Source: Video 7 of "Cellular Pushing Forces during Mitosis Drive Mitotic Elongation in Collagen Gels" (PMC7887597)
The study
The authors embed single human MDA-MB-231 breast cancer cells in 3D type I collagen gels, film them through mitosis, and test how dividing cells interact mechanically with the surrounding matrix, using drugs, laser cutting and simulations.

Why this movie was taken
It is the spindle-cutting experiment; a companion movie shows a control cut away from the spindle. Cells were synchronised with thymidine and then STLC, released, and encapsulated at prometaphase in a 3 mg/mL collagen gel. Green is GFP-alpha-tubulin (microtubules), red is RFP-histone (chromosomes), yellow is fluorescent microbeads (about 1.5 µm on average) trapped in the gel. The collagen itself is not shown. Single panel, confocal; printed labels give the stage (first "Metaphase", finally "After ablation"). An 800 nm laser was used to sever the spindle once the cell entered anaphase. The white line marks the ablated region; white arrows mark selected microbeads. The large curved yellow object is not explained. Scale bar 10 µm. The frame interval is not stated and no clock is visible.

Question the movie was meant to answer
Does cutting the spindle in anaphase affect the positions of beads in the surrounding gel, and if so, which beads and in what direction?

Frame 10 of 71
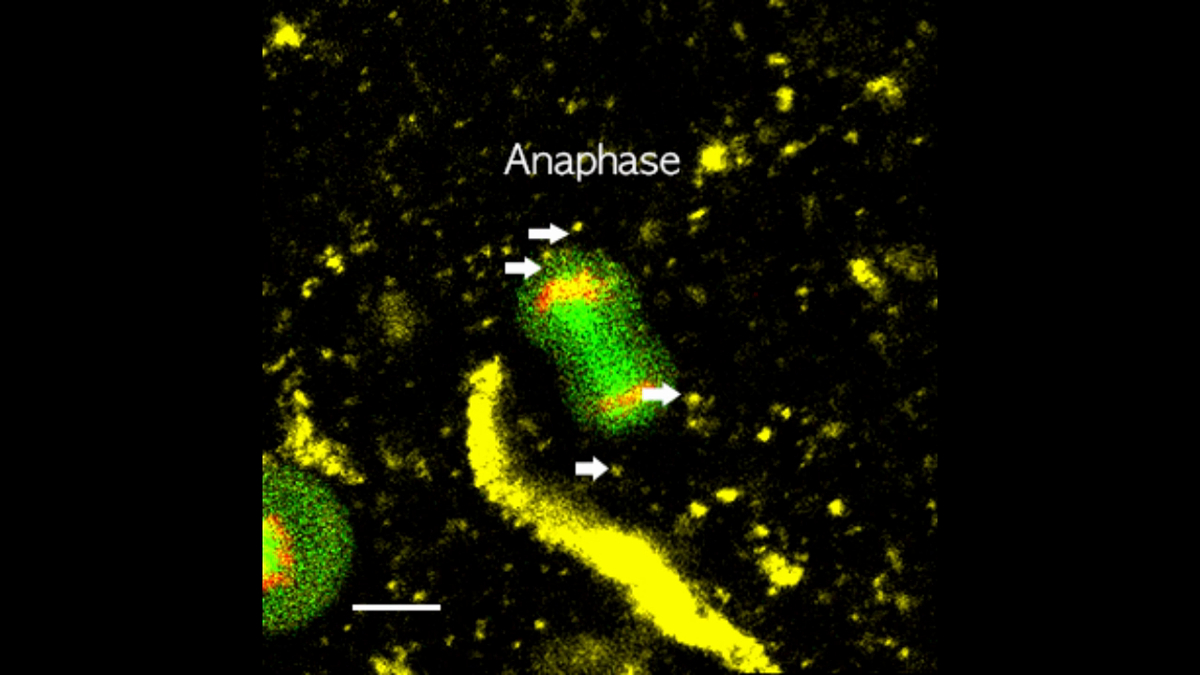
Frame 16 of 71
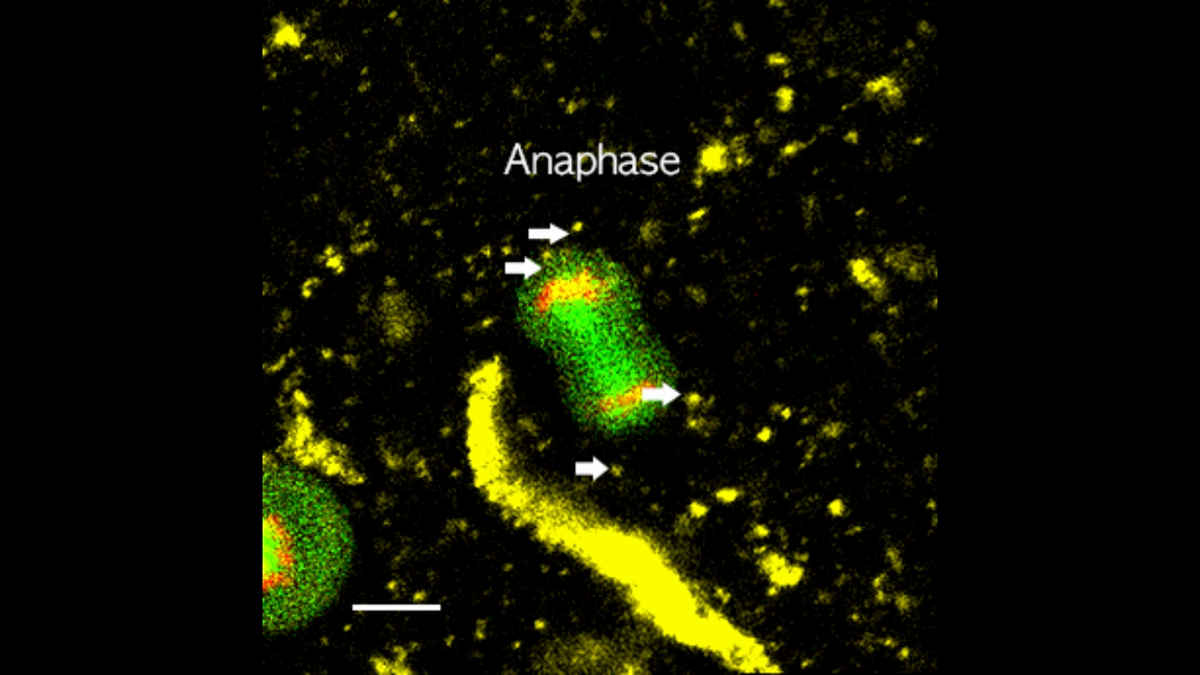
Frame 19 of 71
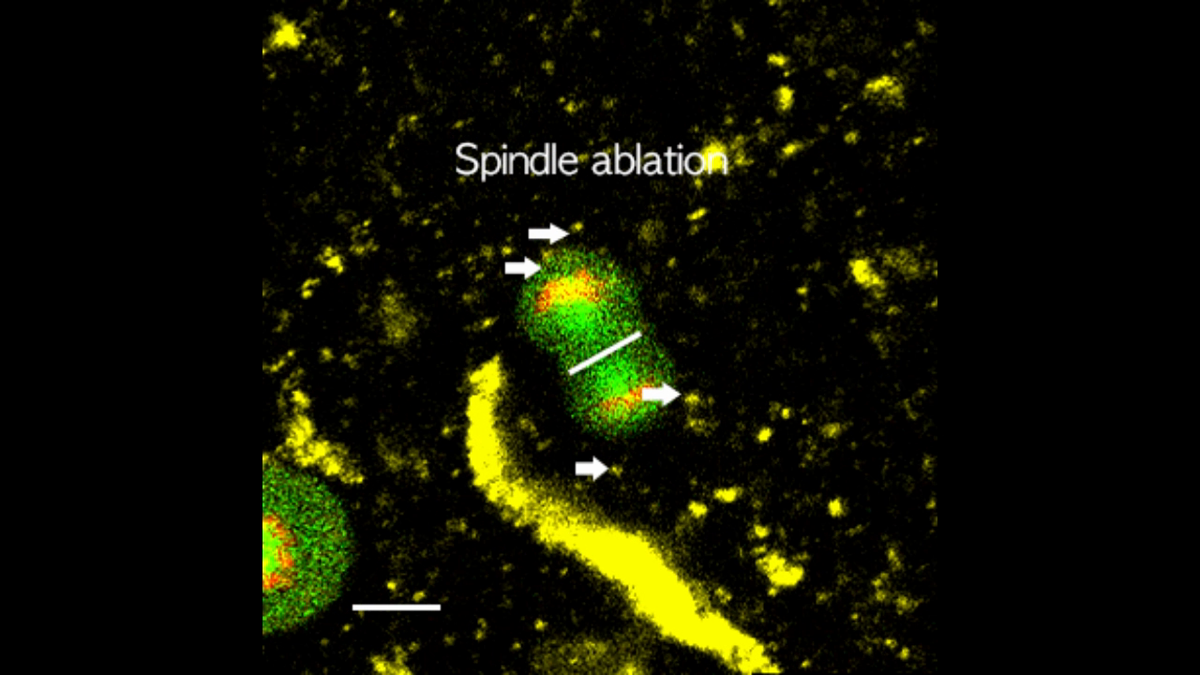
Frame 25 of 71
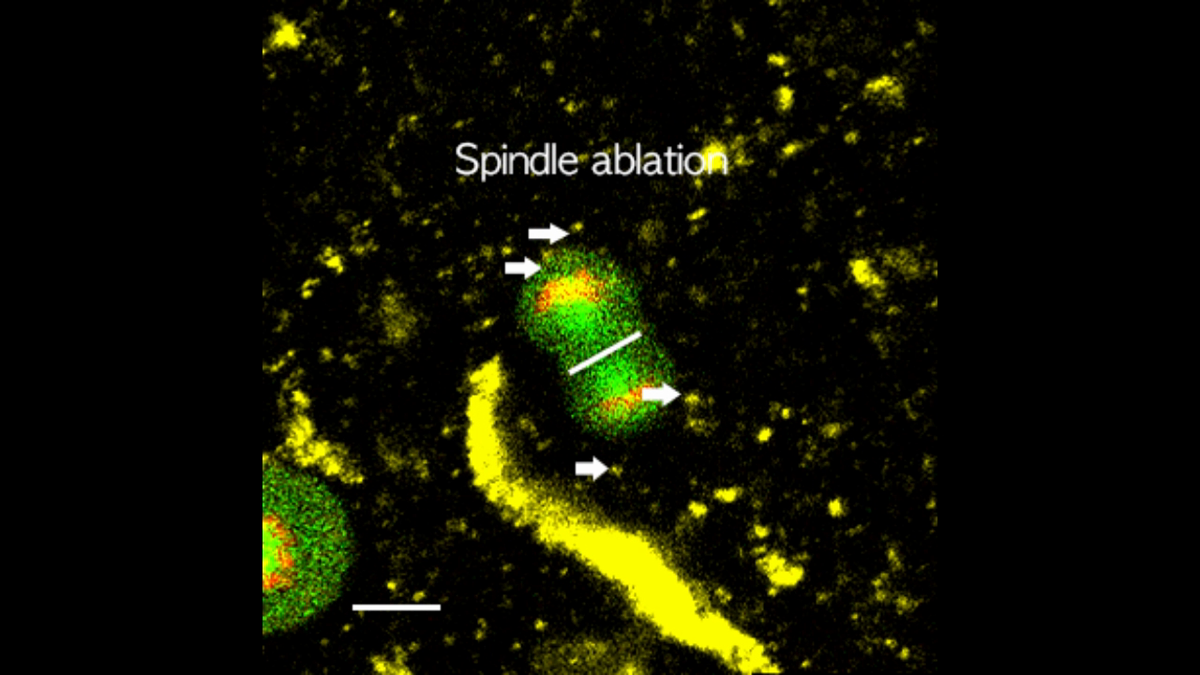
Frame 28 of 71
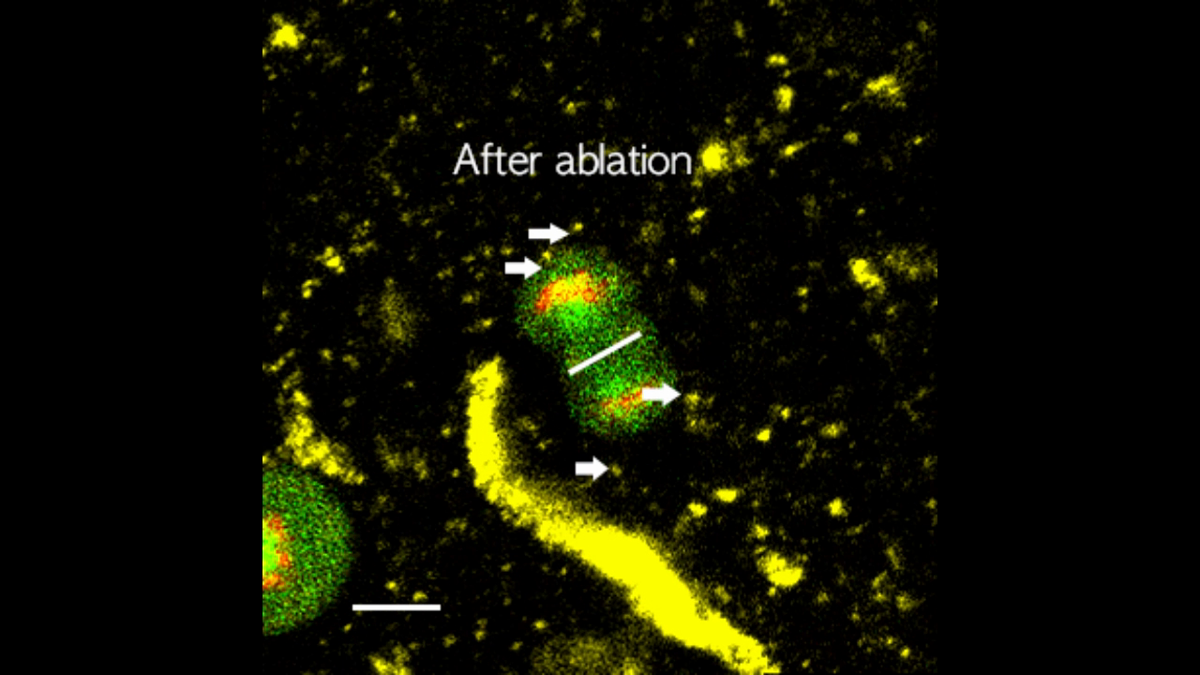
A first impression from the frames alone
Two-way gel recoil excludes simple shrinkage but not the loss of all active forces at once. Seen: anaphase moved pole beads outward and flank beads inward. After the cut both sets reverse, and the waist broadens. Inference: this fits loss of spindle push, but a cell whose furrow and spindle both go slack, for example after wounding, would let the gel relax in the same two-way pattern. Equatorial contraction can also push the cell ends out, so losing the furrow alone could contribute to inward recoil at the poles. The pattern therefore does not by itself assign the load to the spindle, and the cut line spans the waist.

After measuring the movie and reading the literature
Gel around cut dividing cell relaxes both ways
In the one cell shown, after a laser cut across the waist the gel at the cell's ends moved back in and the gel at its sides moved back out, undoing about half of the earlier deformation, while the cell also lost about half of its tubulin fluorescence, so this movie alone cannot show that only the spindle's push was lost.

The deciding tests, a midzone-only cut, a cortex-only cut and a membrane dye, cannot be run here, so the cause stays untested. Everything below concerns one cut cell and one control cell.

A cell dividing in collagen loads the gel in two directions: material beyond the poles is pushed away and material beside the waist is drawn in. The first reader reported that a laser cut across the anaphase midzone reverses both, and warned that this does not single out the spindle.

The reversal is real. The file contains eight distinct images. From metaphase to anaphase, ten pole beads moved out 0.41 µm on average and eleven flank beads moved in 0.35 µm. From anaphase to the last image, 10 of 10 pole beads came back (0.19 µm), 11 of 11 flank beads moved out (0.24 µm), and 112 distant beads stayed put. The contrast exceeds all 235 off-cell nulls and survives changes of centre and axis. Recoil is about half the loading with reversed sign (r about -0.9). The gel relaxes as one mode; simple shrinkage is out. The off-spindle control barely moves, although the same tracker recovers an injected 0.2 µm shift there.

That single mode is why the pattern cannot name the motor. The authors argue from voids beside the furrow (Fig S5) and from simulation that inward flank motion passively follows axial pushing. Flank recoil must then follow any loss of axial push, from spindle, furrow or both; myosin II inhibition also lowers deformation.

One measurement sharpens the caution. After the cut the cell loses 51% of its GFP-tubulin signal, out to the poles, while its neighbour loses 4% and the control about 10%. Imaging bleaching is excluded. A leak or bleaching by the cutting laser remain. Against a leak, cytoplasmic red is unchanged and no halo appears. Against a prompt snap, the first post-cut image shows no recoil. For the spindle, chromatin retracts 15% here and not in the control. Elsewhere, equatorial laser cuts breached the membrane, though most cells repaired.

The paper reports polar recoil, and its Fig 3D arrows already plot the outward flank recoil without comment. Fig 3B shows the green loss, labelled 'Cell retraction'. Its wording is moderate: the spindle is 'at least partially responsible'.

Verdict: the observation is confirmed and already plotted. The non-uniqueness argument holds, but loss of all forces is a possibility (about 32%), not a demonstration; spindle loss leads (about 57%).

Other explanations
1. Whole-cell slackening after cortex or membrane damage, so spindle and furrow push go together (about 32%). For: the line spans the waist; GFP-tubulin falls progressively by 51%, waist before poles, against 4% in the neighbour; waist widens; the off-spindle control keeps 90% of its green. Against: cytoplasmic red does not fall, as an open leak would predict if that red is soluble; no GFP halo outside and no measurable change of cell length. Bleaching by the 800 nm laser remains an alternative for the green loss, though it should be a step unless scanning was repeated. Undecided. The control is one different cell whose earlier loading is not shown, so it is a weak comparison.
2. Furrow loss alone (about 7%). For: blebbistatin lowers matrix deformation and the waist widens. Against: the midzone is visibly interrupted and chromatin retracts.
3. Uniform or death shrinkage (under 2%): flanks would move in; 11/11 move out.
4. Drift, focus or display artefact (under 2%): far beads do not move; the null is far smaller.

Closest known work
Nearest opened: PMC7887597 (source): same cell, same recoil, plotted two-way in Fig 3D. What is left as new: bead counts for the flank recoil, its scaling with loading, and the unremarked 51% GFP-tubulin loss against neighbour and control, all in one cell.
PMC5673306 (opened, passages): pulsed-laser cuts of equatorial cortex in RPE-1 cells cut the plasma membrane too; 8 of 12 cells repaired and resumed furrowing, 2 stopped, 2 died. Same: laser damage at the dividing equator can breach cortex and membrane. Differs: surface cut, no gel, no spindle cut.
PMC544570 (not opened, abstract): anaphase NRK cells severed by microsurgery; no matrix readout in the abstract.
PMC13081819 (not opened, abstract): microneedle pulling on anaphase midzone bundles; no matrix readout in the abstract.

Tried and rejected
Drift and splice artefacts: rejected. Random-centre null and changed centre or axis: the result holds. Shared-noise correlation: |r| stays 0.91 with separate image pairs. Tracker blindness in the control: rejected by injected shift. Imaging bleaching: cannot explain the green loss (neighbour 4%). Went against the wounding reading: no GFP halo and no length change, unchanged cytoplasmic red. Went against a prompt elastic snap: no recoil in the first post-cut image. Waist widening is clear on one side of the line and near the 1 µm limit on the other. An earlier plain width and threshold measure was noisy, and thresholded area (20,263 to 16,885 px) was discarded because it follows a dimming signal. Yellow patches near the line ends were variable and not used; the control's cut spot also brightens. Absolute timing cannot be set: no clock, and the movie seems to omit rows of the ~2 s kymograph.

